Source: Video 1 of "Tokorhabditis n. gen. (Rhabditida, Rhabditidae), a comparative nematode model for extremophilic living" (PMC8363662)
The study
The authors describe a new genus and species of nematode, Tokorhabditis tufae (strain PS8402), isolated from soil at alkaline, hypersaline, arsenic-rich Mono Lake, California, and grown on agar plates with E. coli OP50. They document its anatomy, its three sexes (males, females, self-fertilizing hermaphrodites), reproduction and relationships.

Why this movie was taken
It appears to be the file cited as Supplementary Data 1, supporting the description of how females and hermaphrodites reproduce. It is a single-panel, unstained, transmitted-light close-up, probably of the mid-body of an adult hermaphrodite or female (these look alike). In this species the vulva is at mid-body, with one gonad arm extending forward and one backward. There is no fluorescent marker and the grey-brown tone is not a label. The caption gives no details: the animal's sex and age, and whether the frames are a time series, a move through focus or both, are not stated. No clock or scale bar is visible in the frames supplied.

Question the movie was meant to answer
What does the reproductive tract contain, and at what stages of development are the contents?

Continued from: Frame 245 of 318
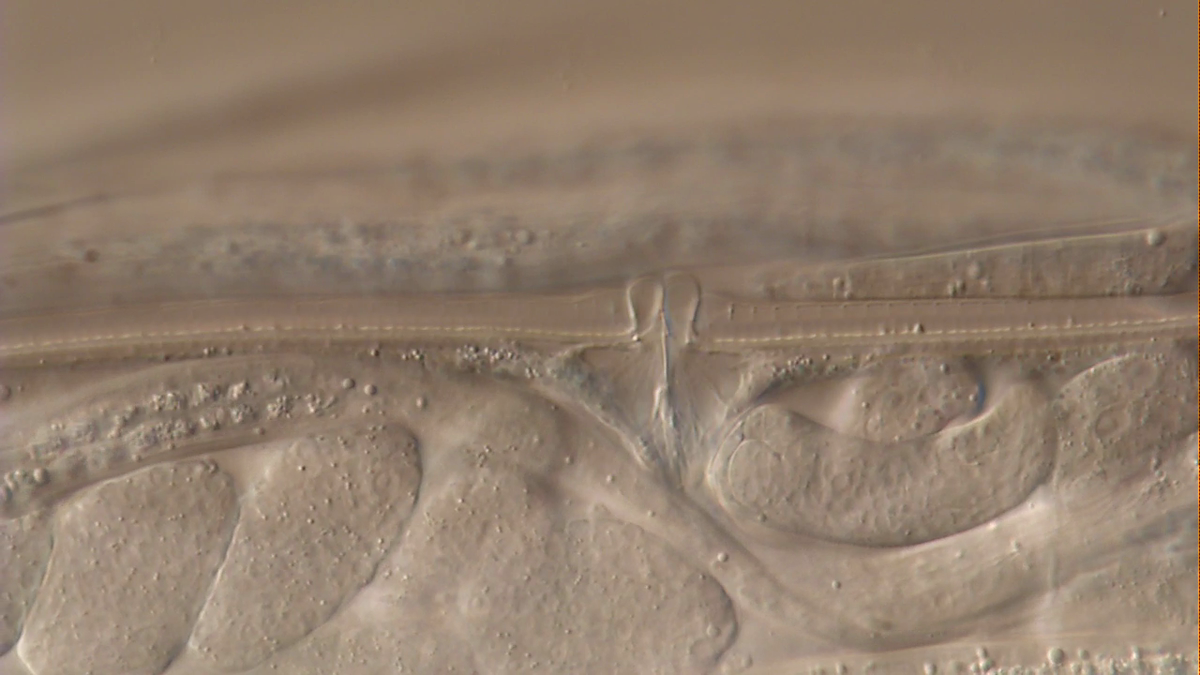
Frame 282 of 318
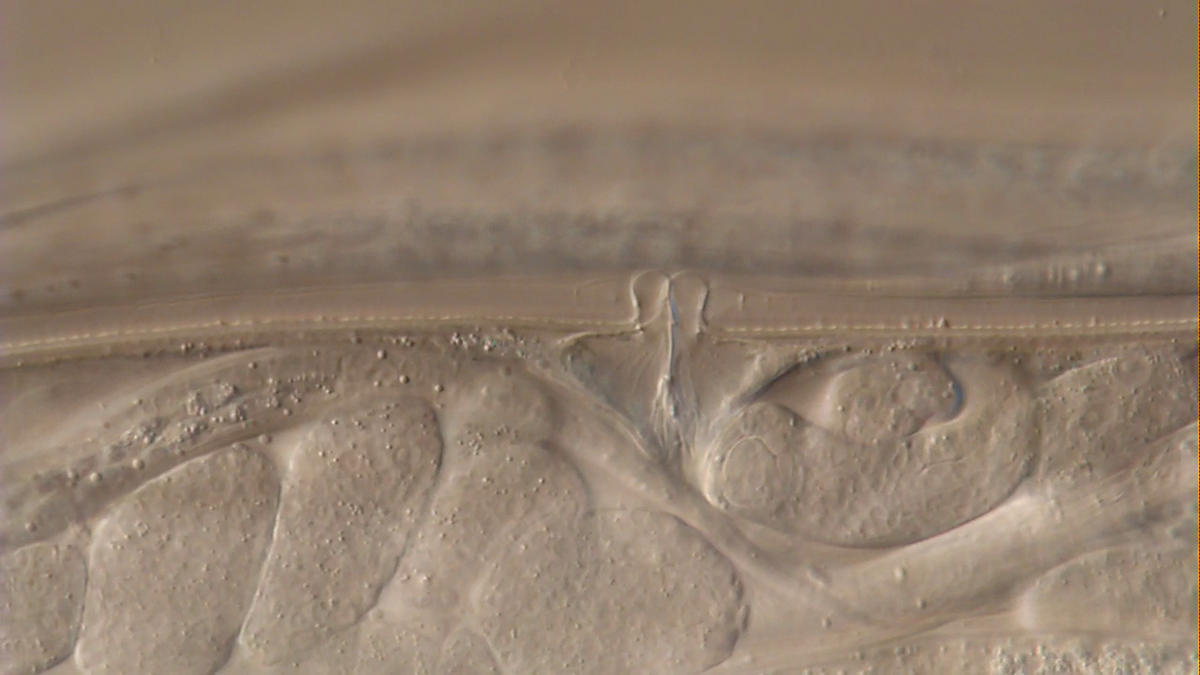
The mother stays between births: her vulva remains closed while slow movement repacks the remaining brood. Across the vulva, the unelongated embryos creep toward it, nearly pause, then advance again late in the interval. Those farthest away move most, while the one nearest barely shifts, so the row is compressed and its members become narrower and more upright. This passive squeezing resembles neither cleavage nor elongation. What looked like one broad mass nearest the vulva now shows a distinct internal boundary, probably between two overlapping embryos. The probable gut is carried along and tilts, its droplet clusters spreading along it.

The sibling keeps its kidney shape, so its vigorous refolding has paused. The smooth oval in its tucked end, probably pharynx, stays in place, and circular profiles show in the oval limb. Those could be gut, nuclei or turns of the body seen end-on, and may only have come into focus; none of this proves hatching. Outside, the sharply focused worm beside the vulva keeps its blunt end in view past mid-interval, then withdraws or sinks out of focus, and may be the newborn.

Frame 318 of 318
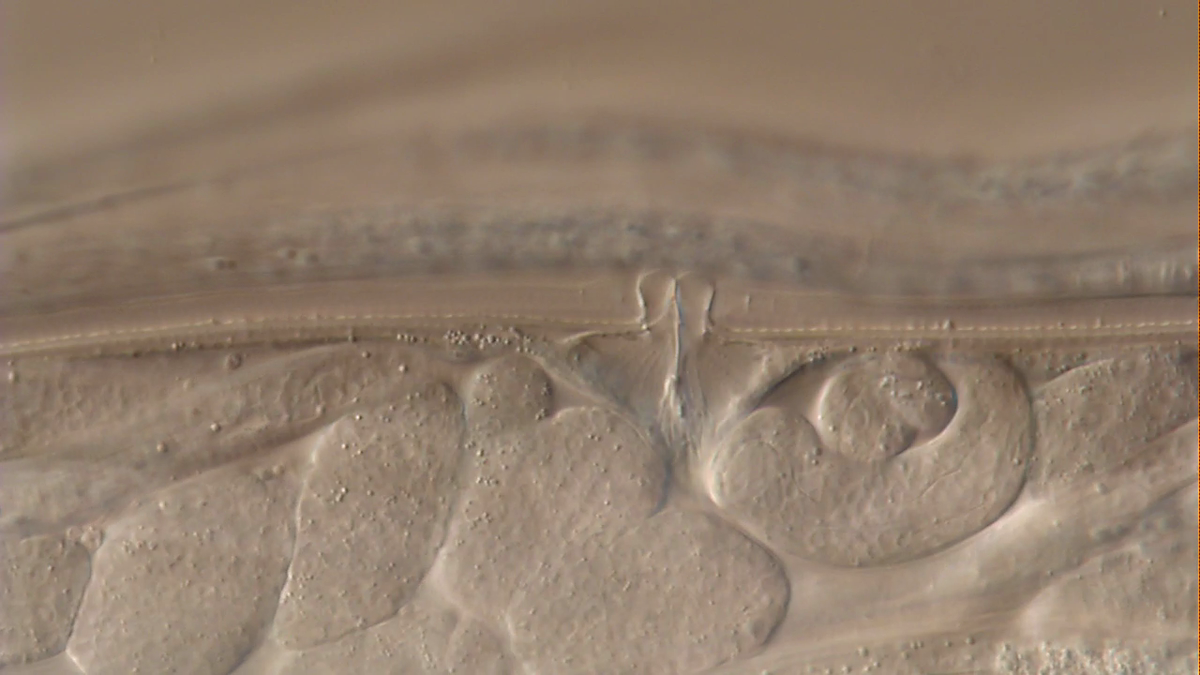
The mother ends the sequence with her vulva closed while the brood keeps pressing toward the vacated space. The embryo nearest the vulva barely moves at first, then advances quickly late in the interval, bulging against the inner end of the birth passage and over the narrowing tube, and indenting where it meets the bulb. The farthest embryo meanwhile stops and slips back a little, so the row is spreading out rather than being pushed along as one. The internal boundary I read as two overlapping embryos has faded, leaving a lobed outline with continuous granules, so this could be one squeezed or bent embryo. A slight focus change probably contributes, because the vulval lips and probable gut droplets also soften.

The sibling keeps its outer bend, but its oval limb gradually rounds and sinks into the crease, and the oval in its tucked end fades. A slow roll or focus change fits better than growth.

Overall, one juvenile left the uterus head first, while an early embryo with large nuclei, several larger unelongated embryos and a folded, active late-stage sibling remain. This supports live birth from a mixed-stage brood, although the sibling's hatching stays unresolved.

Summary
The mother broods offspring in her uterus and releases a juvenile through a muscular mid-body vulva. The frames carry no clock, so times are frame numbers. A round-ended, droplet-bearing body, probably the juvenile, jumps toward the vulva (frames 31–32), stalls against it, backs off (62–90), then returns and slips beneath it (93–104). A rounded tip with fine paired lines, probably its head, then enters the birth canal (115–134), waits there until about frame 163, and advances in two bouts (163–173 and 179–191) to the lips. By frame 192 the head and forebody are outside; the rest lengthens through 194, only a tapering end remains at 195, and the vulva is closed by 196. As the juvenile leaves, the embryos across the vulva shift toward it by about one juvenile body-width (191–196). A folded sibling beside the vulva keeps refolding, then settles into a kidney shape (245–318). No second birth occurs and no embryo visibly advances in stage.

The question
The movie largely answers the question. The tract holds a mixed-stage brood: a bean-shaped early embryo with a few large nuclei, some with a nucleolus (frames 174, 211, 260); larger, unelongated embryos with more numerous, smaller, probably nuclear profiles (20, 179), which makes unfertilized oocytes unlikely; at least one elongated, folded late embryo or juvenile with a probable pharynx (204, 245); and a juvenile that leaves head first (192–195). Live birth is therefore shown. In *T. tufae* live-bearing is known to be obligate, and embryos grow within the mother (PMC10325857). Exact stages remain unclear, because focus and overlap hide boundaries. The sibling's hatching is unresolved. The round-ended body is probably the newborn, but its trunk is lost in depth, so the link is not certain.

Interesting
First, the retained embryos flatten, dent and repack without a visible rigid shell (frames 1, 179, 318). Other work on this species found no rigid eggshell or permeability barrier, and embryos about 3.6 times larger in area at the threefold stage than at one cell (PMC10325857). That fits the pliability seen here, though this movie shows no growth. Embryo volumes followed by stage within one mother would test how crowding and growth interact.

Second, the head sits in the birth canal for tens of frames before a very fast exit, and the vulva recloses although an active sibling lies beside it. The juvenile may force the exit or wait for vulval muscle to relax or contract. The two bouts suggest effort by the juvenile, but the first coincides with a surge of the brood. I am fairly sure of the sequence, unsure of the trigger. Calcium reporters in vulval muscle, high-speed imaging, and paralysed juveniles could separate these.

Third, the retained sibling refolds quickly while its neighbours barely move (frames 197–200), so its body-wall muscle probably works before birth; its later, slower bend (220–245) coincides with a push from the brood and could be passive. Paralysing offspring muscle and following embryos in three dimensions would test this.

